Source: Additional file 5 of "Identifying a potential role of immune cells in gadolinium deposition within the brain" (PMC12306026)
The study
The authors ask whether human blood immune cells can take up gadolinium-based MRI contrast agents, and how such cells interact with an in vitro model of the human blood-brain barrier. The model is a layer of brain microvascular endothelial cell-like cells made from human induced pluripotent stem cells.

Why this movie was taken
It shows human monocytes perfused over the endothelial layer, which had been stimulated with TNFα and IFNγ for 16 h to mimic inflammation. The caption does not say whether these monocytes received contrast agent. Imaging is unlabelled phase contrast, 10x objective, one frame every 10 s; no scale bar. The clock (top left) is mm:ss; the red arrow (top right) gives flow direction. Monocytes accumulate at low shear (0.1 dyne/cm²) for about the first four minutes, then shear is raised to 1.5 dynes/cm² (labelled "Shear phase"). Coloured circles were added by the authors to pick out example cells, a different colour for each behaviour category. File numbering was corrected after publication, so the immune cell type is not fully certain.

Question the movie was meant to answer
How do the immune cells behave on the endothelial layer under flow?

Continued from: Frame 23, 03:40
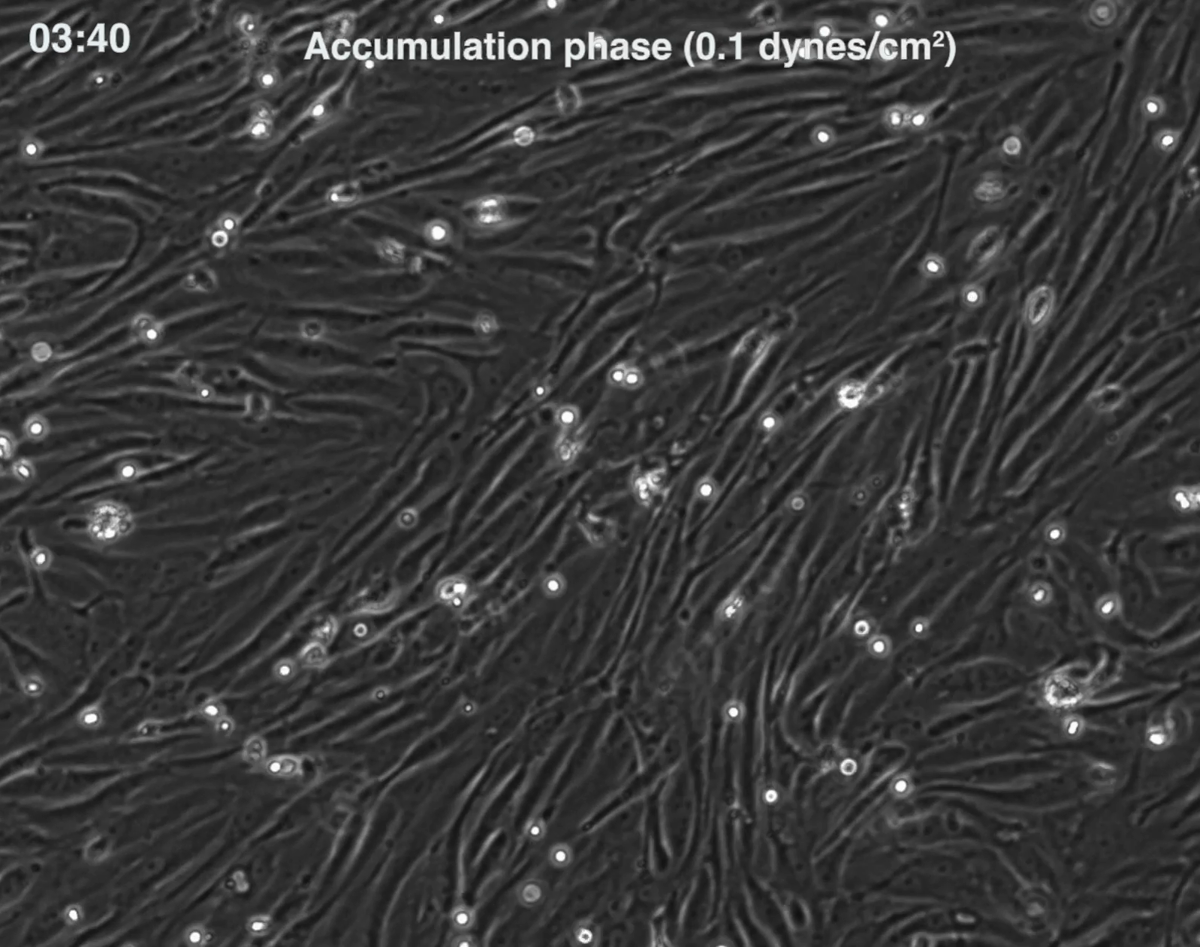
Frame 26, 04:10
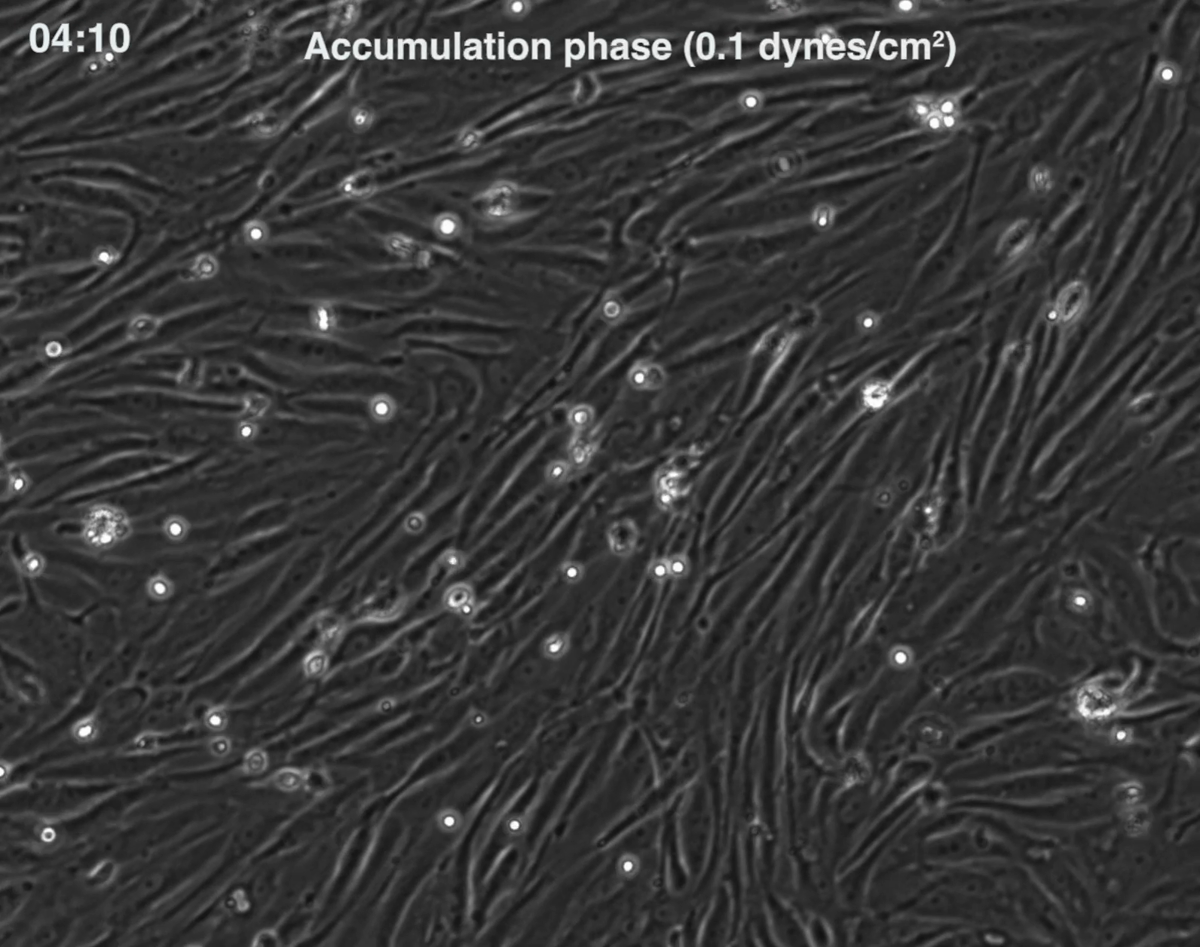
The monocyte population is being sorted into cells that can anchor and cells that cannot. The pair toward the upper right keeps its place and by 04:00 has grown to a tight group of at least four, still there at 04:10. A stable anchorage gathering newcomers fits either leukocyte-on-leukocyte capture or an especially adhesive patch of endothelium. On the right, by contrast, one round monocyte stays with its endothelial neighbours throughout while its partner of 03:40 and a later pair beside it depart. Proximity to an arrested cell is thus not enough to hold its companions.

The central monocyte that had flattened by 03:00 has probably begun to crawl. Its dim body shifts gradually, against the flow, and by 04:10 it is a broad ring nearly one body width from where it had flattened, so it was remodelling on the surface rather than crossing. In the nearby pair, both cells are bright until 03:50, then one becomes a dim ring while its partner stays bright, probably flattening through integrin bonds and actin-driven spreading.

Fewer unattached cells remain by 04:10, perhaps because supply is thinning. Shear is still low, so the strength of these bonds is untested.

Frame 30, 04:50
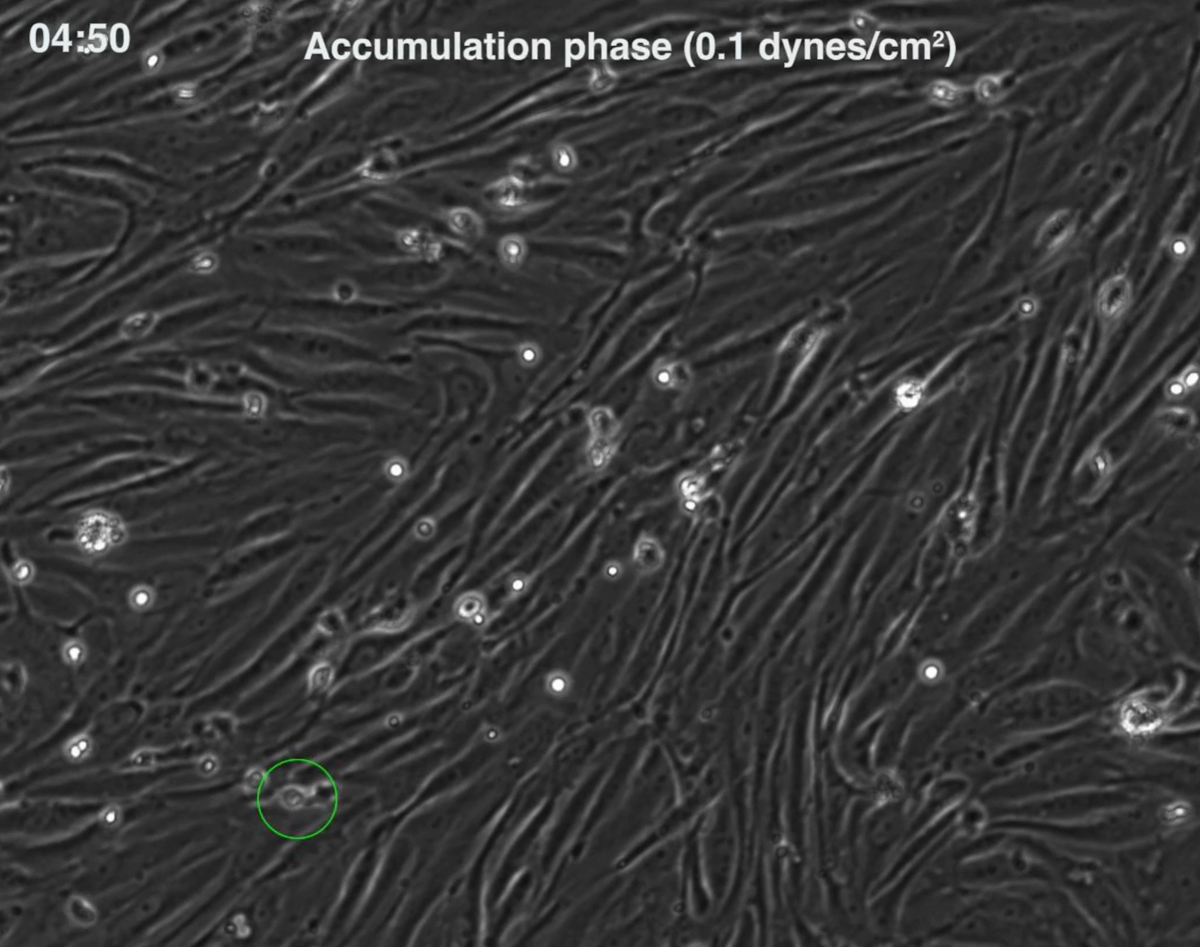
The monocytes that anchored are now spreading, and some shift, while weakly held companions leave, so the attached population is maturing beyond capture. In the upper left, a round monocyte holds its place among its endothelial neighbours until 04:30, then dims to a ringed body by 04:50. Other cells stay bright, favouring integrin-supported flattening over defocus.

The tight group of four toward the upper right thins to two by 04:30, so most of it was not firmly arrested. The remaining two become dimmer, and the gap between their centres roughly doubles against the fixed endothelium by 04:50, so they are probably crawling apart as they spread.

The authors now mark a low-contrast site in the lower left. It is probably not one elongated cell but two monocytes side by side, a ringed one and a dark, flattened one, at the place where the pair landed at 01:50. They have thus held there for three minutes; crossing is unproven. The bright central cell and the round monocyte on the right remain attached without spreading. Fewer unattached cells remain, and shear is still low.

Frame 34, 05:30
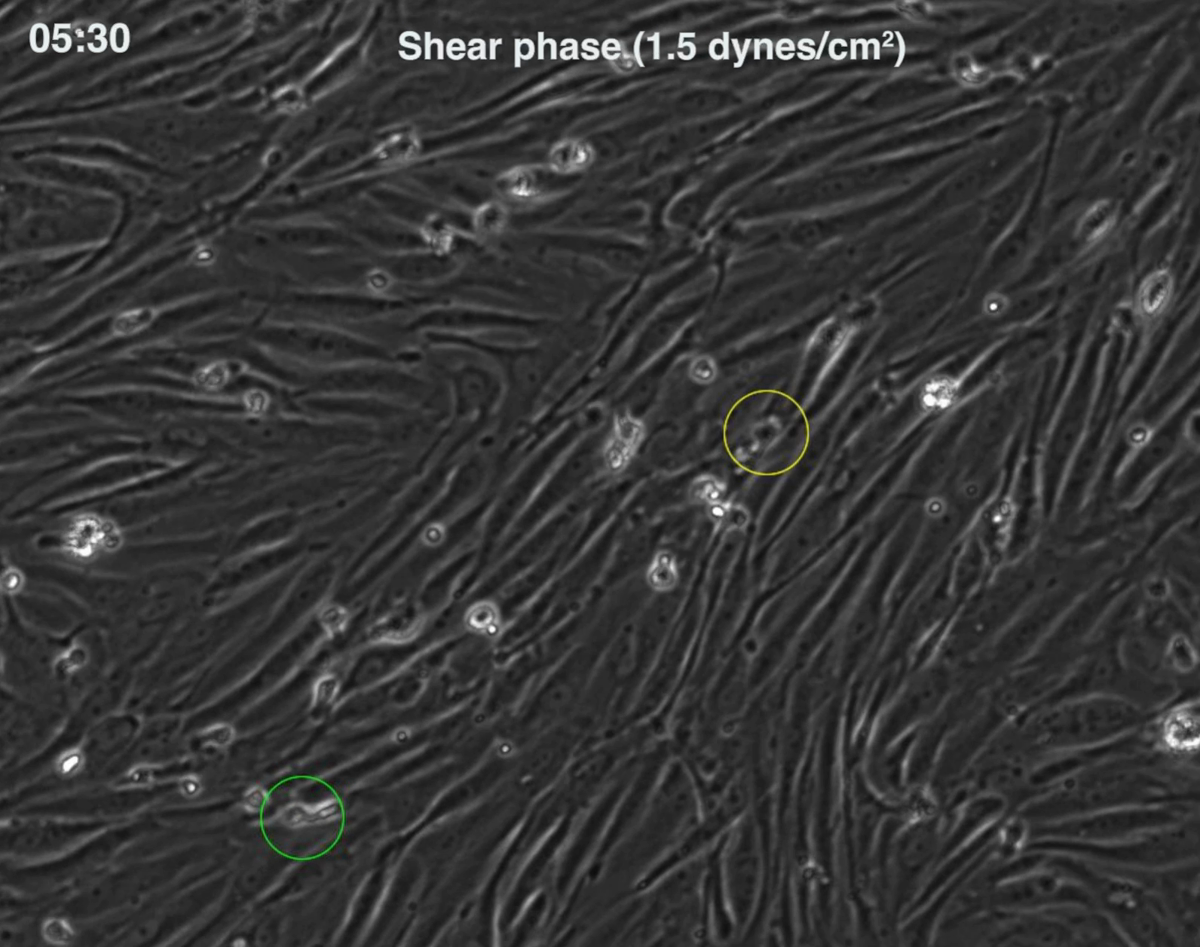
The fifteen-fold rise in shear is separating monocytes that merely stuck from those that have anchored firmly. Although the new phase begins at 05:00, many round cells remain then; most are gone by 05:10, when a streak parallel to the flow shows one object racing past. The round monocyte on the right is among those lost, so its long hold was strong enough only for low shear.

The central pair separates by shape: a bright, round cell, probably its round member, lies nearly two diameters downstream by 05:10 and is gone by 05:20, while the dim, ringed partner stays. A flattened monocyte meets less drag and can spread the load over more integrin bonds. Another round cell, toward the right, holds to 05:20 but has slipped several diameters downstream by 05:30. Some round cells do resist, however.

Flattened cells also move. In the upper left, a dark, ringed monocyte advances against the flow until it touches a bright, round one, so the broad body there by 05:30 is probably two cells.

The authors now mark a second low-contrast, irregular cell near the centre. At the first mark the dark partner has drawn out. Neither site demonstrably shows crossing, and the endothelium stays continuous.

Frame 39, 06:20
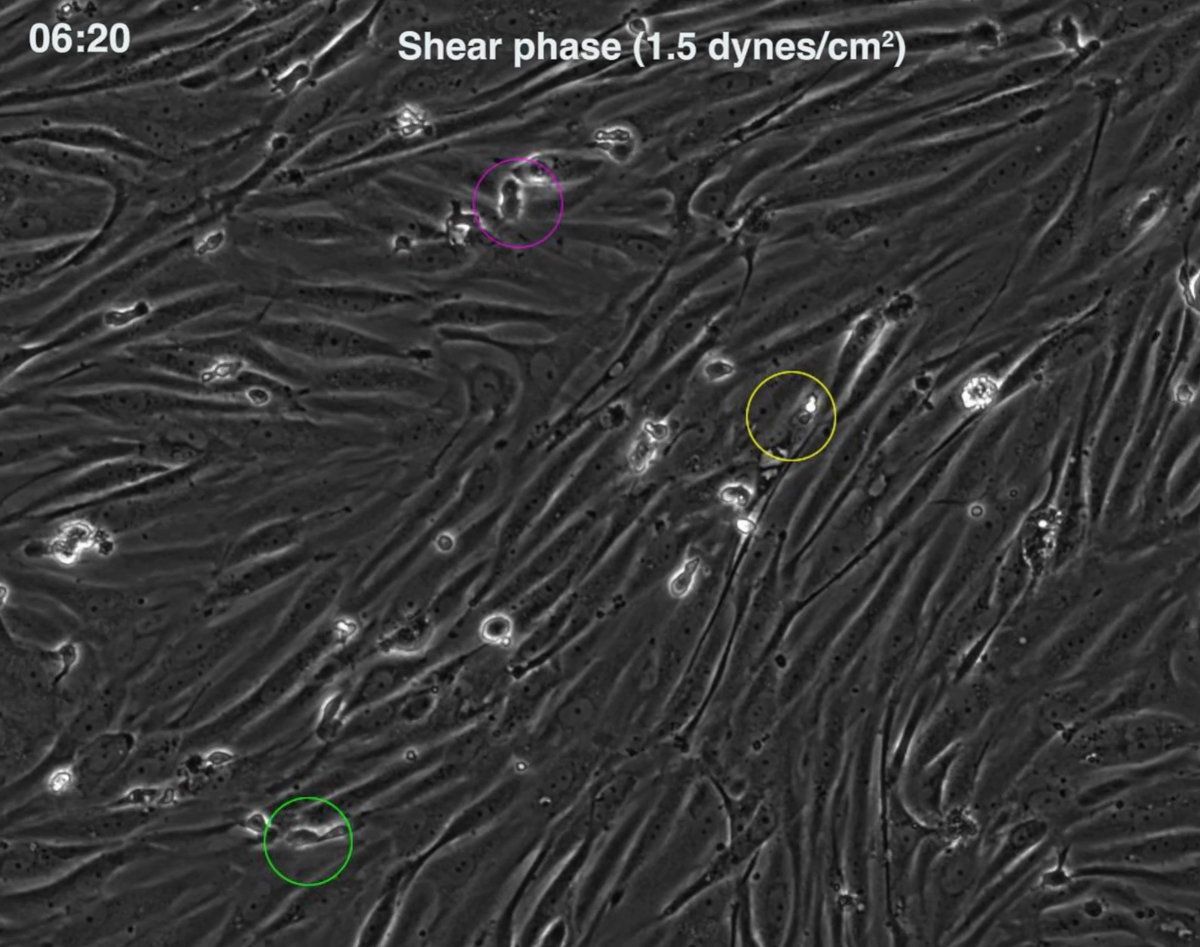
The monocytes that survived the rise in shear are now polarising and starting to move over the endothelium, probably powered by actin at the front while integrin bonds turn over beneath. The marked cell near the centre gives the best evidence. From 05:40 to 06:00 it changes from a dim ring to an elongated body, and by 06:20 it lies roughly one cell diameter further along its stationary endothelial neighbours. Its path runs across and partly against the flow, so drag cannot explain it. A bright, compact body appears at its forward end by 06:10. If this is the same cell, it is probably rounding or lifting there, which argues against completed crossing; a newly lodged cell is possible.

Another attached monocyte nearby becomes pear-shaped. The newly marked upper-left cell is the ringed monocyte that had dimmed there by 04:50; it edges upstream until it meets a lens-shaped endothelial cell present before perfusion, and becomes elongated and dark. The whole layer comes into sharper focus by 06:00, so darkening does not prove crossing. At the lower-left mark the cells stay in place. Losses are now few, though the small round cell that was slipping downstream is gone by 06:00.

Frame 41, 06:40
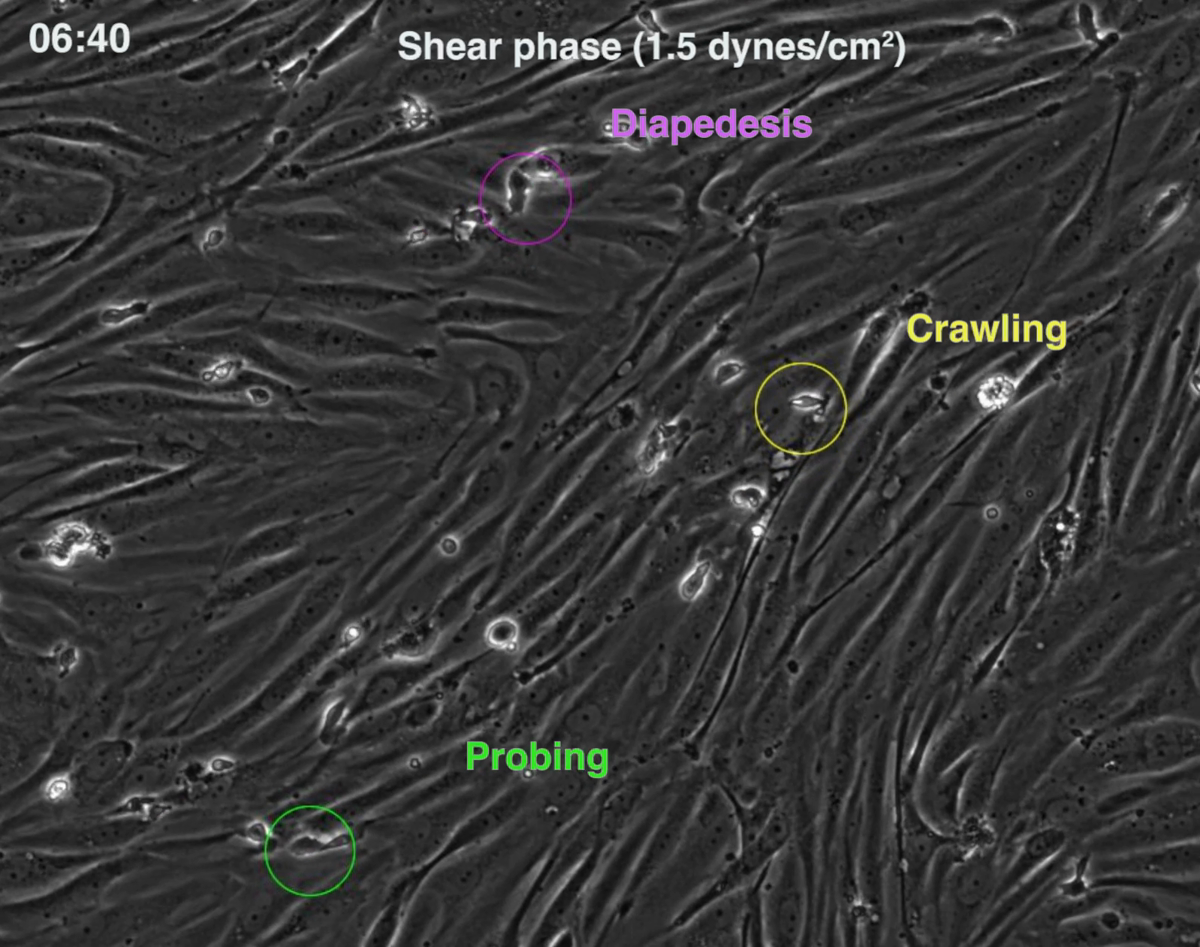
The attached monocytes are following different courses under the same flow, which the authors now name crawling, diapedesis and probing. In related assays with T cells, crawling cells migrate continuously whereas probing cells stay within about two cell sizes of one point [PMC11999694]. The crawling cell near the centre turns from a bright, compact body into a branched one by 06:30, then a pointed spindle with a small lobe by 06:40. Relative to its endothelial neighbours it gains little ground, so it is probably pausing to re-aim, with actin pushing out new protrusions and withdrawing others. This makes brief rounding likelier than a newly lodged cell.

The upper-left cell, labelled diapedesis, stays dark and elongated against the lens-shaped endothelial cell. Its bright edges run along both sides, so it may still lie on the surface and be testing that cell's margin; entry is not resolved here. At the lower-left probing mark, an oval body and a smaller one joined to it, probably the original pair, keep their place with slightly altered outlines, perhaps testing junctions or the endothelial surface. Most other attached cells hold, and no gaps are visible.

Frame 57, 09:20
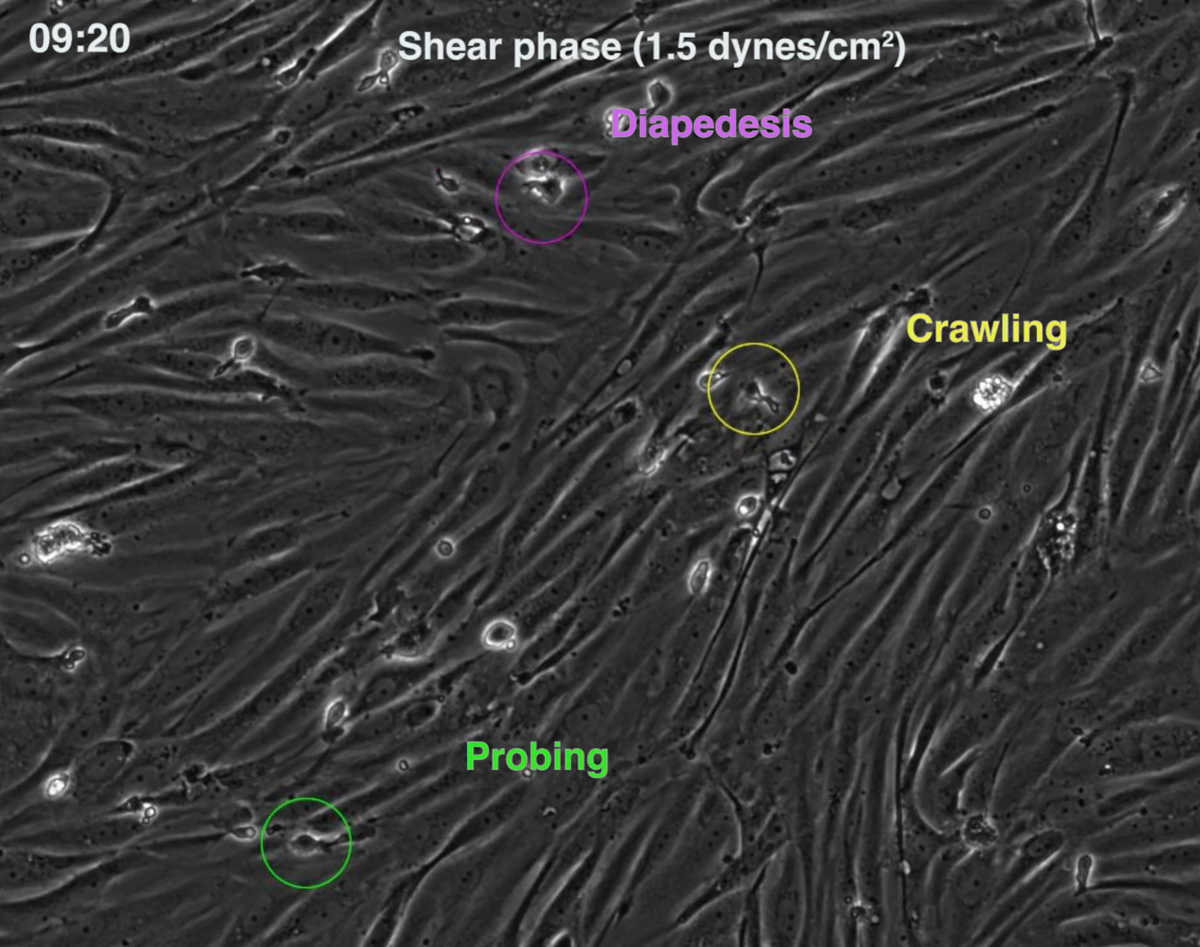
The monocytes that withstood the higher shear are now migrating. The marked crawling cell becomes a compact body trailing a thin tail by 07:10, holds there for over a minute, then advances tail-last by more than a cell diameter past its endothelial neighbours. Its net gain supports my earlier reading of a pause to re-aim. Actin probably drives the front while myosin retracts the tail and integrin bonds turn over.

In the upper left, the marked diapedesis cell slides about one diameter along the lower margin of the lens-shaped endothelial cell, changing from a dark rod to a bright-edged oval by 08:10 and a dark, lobed body edged by bright bands by 08:40. These reversals suggest a cell still largely on the surface, probing that margin. A nearby unmarked monocyte, round and bright at 07:10, darkens by 08:10 and keeps moving, more than two diameters in all, so flattened crawling on top is likelier than a second crossing.

At the probing mark, the oval body reshapes in place, but its smaller partner flattens and has begun to move upstream by 09:20, drawn out on a dark strand. No endothelial gaps are visible.

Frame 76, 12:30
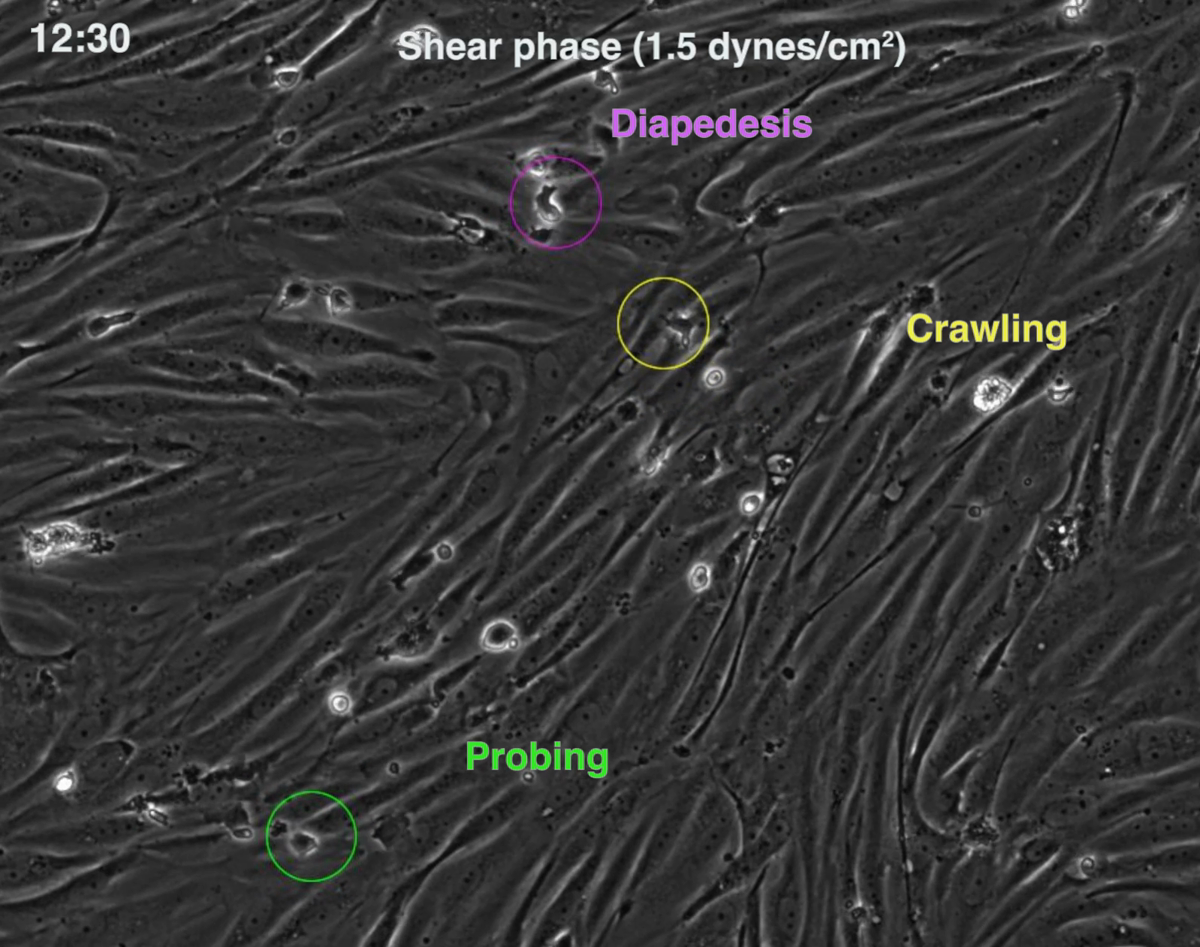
Attached monocytes are actively migrating under unchanged shear, and one visits the site marked as diapedesis. This small dark monocyte is the unmarked one that darkened around 08:10. It crawls about three cell diameters, largely against the flow, touches the marked cell by 11:20 and then passes along its lower edge, so its darkness reflected flattened crawling on top. It may be following chemokine; chance is also possible. The diapedesis cell stays put but reshapes repeatedly: a bright-edged elongated body at 10:20–11:00, then dark with a bright-rimmed lobe by 12:20. In T cells, some protrude and retract several times before diapedesis is completed [PMC11999694].

The marked crawling cell travels a similar distance in nearly the opposite direction, which favours actin-driven motility over passive drag; it passes a round neighbour at 10:00–11:00 that stays behind.

The probing site divides. Its partner monocyte spreads into a broad, low-contrast body more than a diameter upstream, joined by a strand that has let go by about 11:10, leaving a compact oval at the mark. The departing cell is flattened or perhaps partly beneath the endothelium. The endothelium shows no gaps.

